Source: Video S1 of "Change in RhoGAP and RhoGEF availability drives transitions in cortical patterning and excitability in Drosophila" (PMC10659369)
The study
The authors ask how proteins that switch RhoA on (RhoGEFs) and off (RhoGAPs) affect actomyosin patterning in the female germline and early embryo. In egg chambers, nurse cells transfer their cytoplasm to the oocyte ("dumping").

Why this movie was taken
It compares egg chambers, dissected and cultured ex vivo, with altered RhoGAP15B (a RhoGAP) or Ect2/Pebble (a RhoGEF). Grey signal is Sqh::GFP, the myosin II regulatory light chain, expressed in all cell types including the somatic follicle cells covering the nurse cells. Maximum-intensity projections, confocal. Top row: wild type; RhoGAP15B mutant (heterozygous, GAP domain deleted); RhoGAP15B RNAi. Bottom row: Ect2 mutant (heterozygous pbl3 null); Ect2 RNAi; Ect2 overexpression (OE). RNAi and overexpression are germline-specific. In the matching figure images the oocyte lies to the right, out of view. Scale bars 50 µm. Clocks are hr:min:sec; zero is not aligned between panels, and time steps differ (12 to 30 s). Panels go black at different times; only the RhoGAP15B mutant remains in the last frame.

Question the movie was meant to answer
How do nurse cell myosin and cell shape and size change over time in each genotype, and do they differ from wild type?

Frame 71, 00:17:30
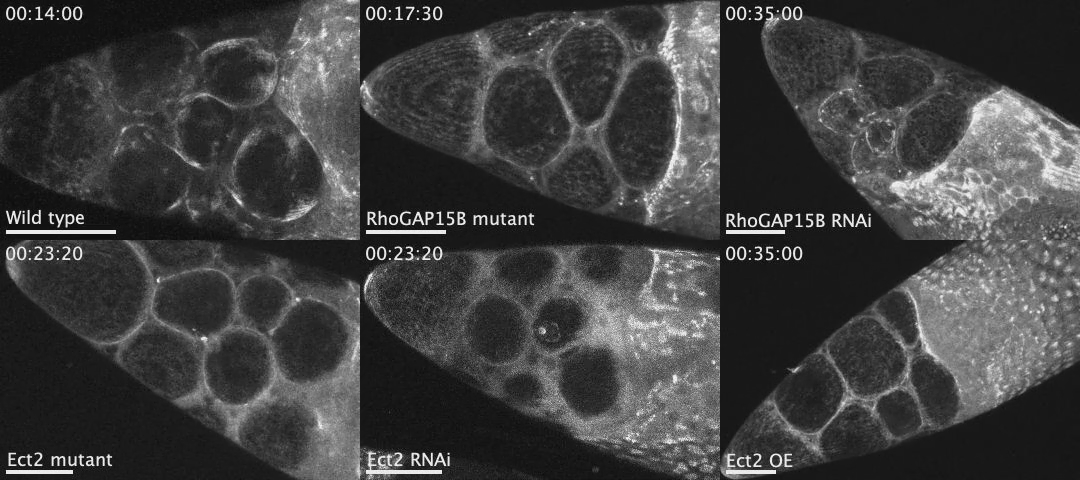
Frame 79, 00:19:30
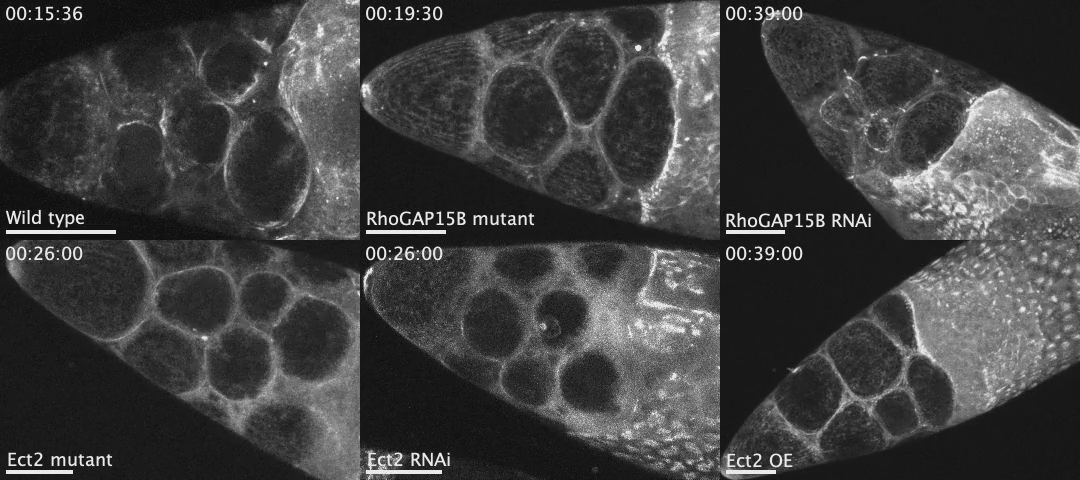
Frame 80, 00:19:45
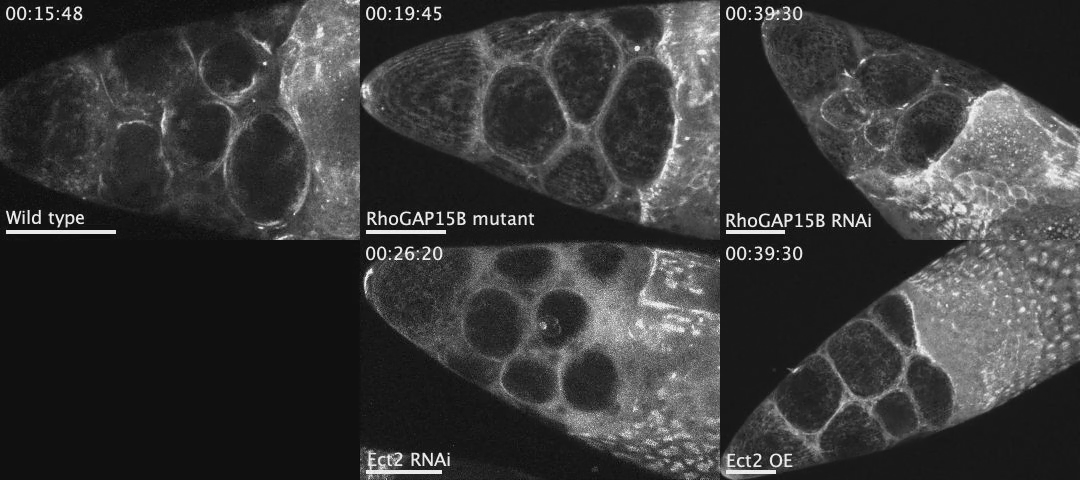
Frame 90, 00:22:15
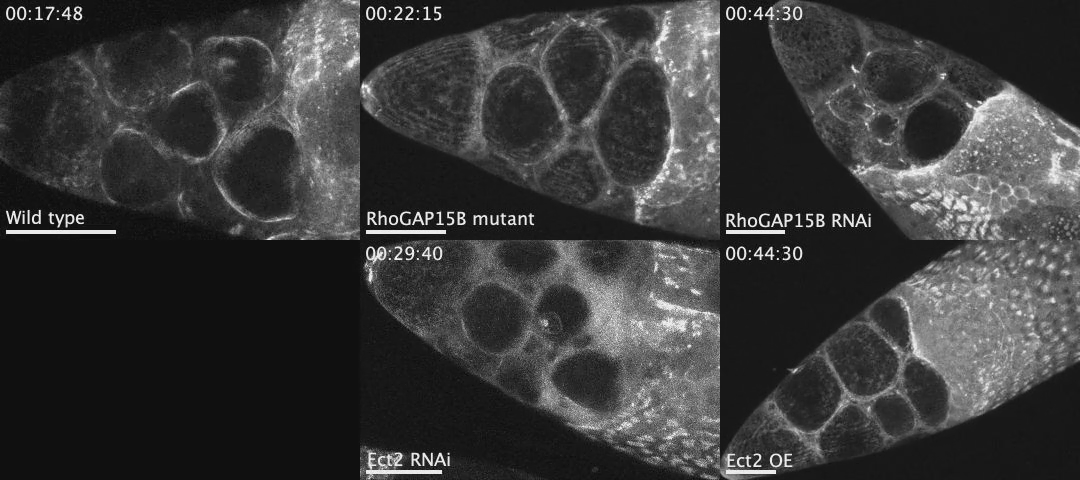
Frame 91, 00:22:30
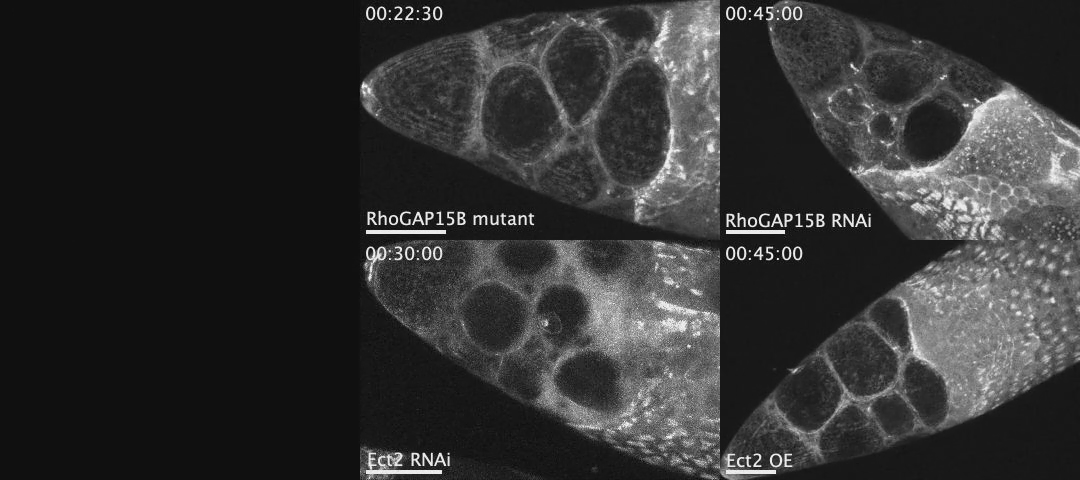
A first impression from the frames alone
Nurse cells with faint cortical myosin trade area back and forth, possibly reversible cytoplasm exchange. Seen: from about 19:40 the small lower cell fades or shrinks, then returns as a clear round profile about every five minutes. Its oocyte-adjacent neighbour widens when it is lost, while the central cell stays nearly constant. Known: dumping is expected to be largely directional, with contraction driving its late part. Inference: weakly contractile cells linked by a ring canal could slosh cytoplasm as a slow two-chamber oscillator, with little net emptying. Weak but nonzero myosin rims come and go on these cells, so residual contraction could drive it. Local tilting remains the main alternative.

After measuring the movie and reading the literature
One Ect2-depleted nurse cell pulses every five minutes
In one fly egg chamber described as lacking large contraction waves, one small nurse cell appears to shrink and re-expand about every 4.7 minutes, near the rhythm of normal waves, but it is not shown that cytoplasm flows back and forth or that contraction is the cause.

The test this idea most needs, full volumes with a tracer in the ring canal, cannot be run on these projections, and the nearest substitute came out against it. The larger neighbour peaks near the small cell's minima in 5 of 8 cycles, when about 3 are expected by chance. The central control cell is just as anticorrelated. Clean antiphase appears only in a window picked afterwards, with one of the segmentation methods. Exchange of cytoplasm is not shown.

What is seen is a regular pulse in one nurse cell of one chamber. Its dark interior appears as a crisp profile with a bright rim, shrinks, dissolves into haze and re-forms. Nine maxima in 43 minutes give a period of 4.7 minutes, more regular than any of 2000 correlated-noise runs. It starts within about three minutes, much earlier than the first reader noted. Of four cells traced, only this one passes that test. The border with the neighbour swings about 4 um either way at nearly the same period, a measure that needs no outline. The rhythm fills 59% of active nurse-region pixels and 1% of follicle pixels, so whole-sample tilt or focus drift is not the cause. Local tilting or reshaping in depth may account for much of the apparent area change.

The likeliest driver is residual actomyosin contraction. Rim myosin peaks 0.3-1.0 minutes after the cell is largest in 7 of 9 cycles, as it shrinks. The wild-type panel, the late part of Video S3 and one segment of germline Zip in Video S4 have a similar rhythm. It is rare in the Ect2 mutant panel (10%), the early part of S3 (9%) and the S4 close-up (6%). The rim timing is absent in the central cell and at zero lag in the other two, a travelling wave was not resolved, and projection can brighten rims without contraction. The cause is therefore inferred. Incomplete knockdown is a guess.

The source paper, the nearest paper opened, shows this chamber in Figure 2E and Figure S1C, with few myosin accumulations and stalled dumping, and calls knockdown waves erratic or blocked. Its stills are too sparse to show the cycle, and I found no period or area trace. The published version and the earlier wave paper could not be opened. What remains as new is narrow: one Ect2-depleted nurse cell keeps a regular pulse near the normal wave period without net loss of profile area. More chambers, full stacks and tracked particles would test whether this is general and whether flow reverses.

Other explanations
1) Reversible cytoplasm exchange through a ring canal (about 20% that it makes up a substantial part of the area change; can coexist with contraction). For: antiphase at frames 60-100; amplitudes treated as spheres imply similar volume swings (my estimate, ~7,700 and ~6,400 cubic um). Against: 5 of 8 cycles, near chance; the central control is as anticorrelated; a moving shared border gives reciprocity without flow. The needed test (full stacks plus tracer in the canal) cannot be run here. 2) Out-of-plane reshaping at constant volume as the main source of the apparent area change (about 60%; can coexist with contraction). For: at minima the profile gives way to bright haze, as oblique walls would. Against: nothing decisive. 3) Whole-sample tilt, drift or focus cycling (<5%): follicle regions show no such motion or intensity rhythm (1%); the late stage jumps are not periodic. Local tilt is not excluded. 4) Follicle or stretch-cell contraction squeezing the germline (about 15%). Such oscillations are known in follicle cells (abstracts), Sqh::GFP marks all cells, and 27% of the wild-type follicle box has the period. Against: 1% in this chamber's follicle box, and germline-only Zip in S4 shows the period.

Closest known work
Nearest paper opened: PMC10659369, the source. Same chamber, weak or erratic waves and stalled dumping reported, and membrane fluctuations used as the sign of waves; what is left as new is only that one cell in this chamber cycles regularly at ~4.7 min. It cites ref 13 for nurse-cell waves (~0.3 um/s) and the two-phase model; that paper could not be found or opened, so earlier report of wave periods or backflow is unchecked. PMC11111359 (published version): not available. Abstracts only, not opened: PMC8548275, one-way volume exchange by hydraulic instability in C. elegans germ cells, not a cycle; PMC4759631 and PMC5399299, basal myosin oscillations in Drosophila follicle cells, another tissue.

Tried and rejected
Threshold areas of the small cell (merged with haze, different phases). Outer body-edge traces (unstable, partly hitting the scale bar and label, no consistent period). Rotating-wave test by angular modes (inconclusive). Outline tracking in other genotypes (traces jumped between cells), not used. Whole-panel pixel periods are dominated by slow drift in every mutant panel, including Ect2 RNAi (median 8.3 min), so regional boxes with one common filter were used. First S4/S3 analysis used a wrong S4 frame interval; redone at 20 s. Reciprocity tested per cycle and against chance: not supported.

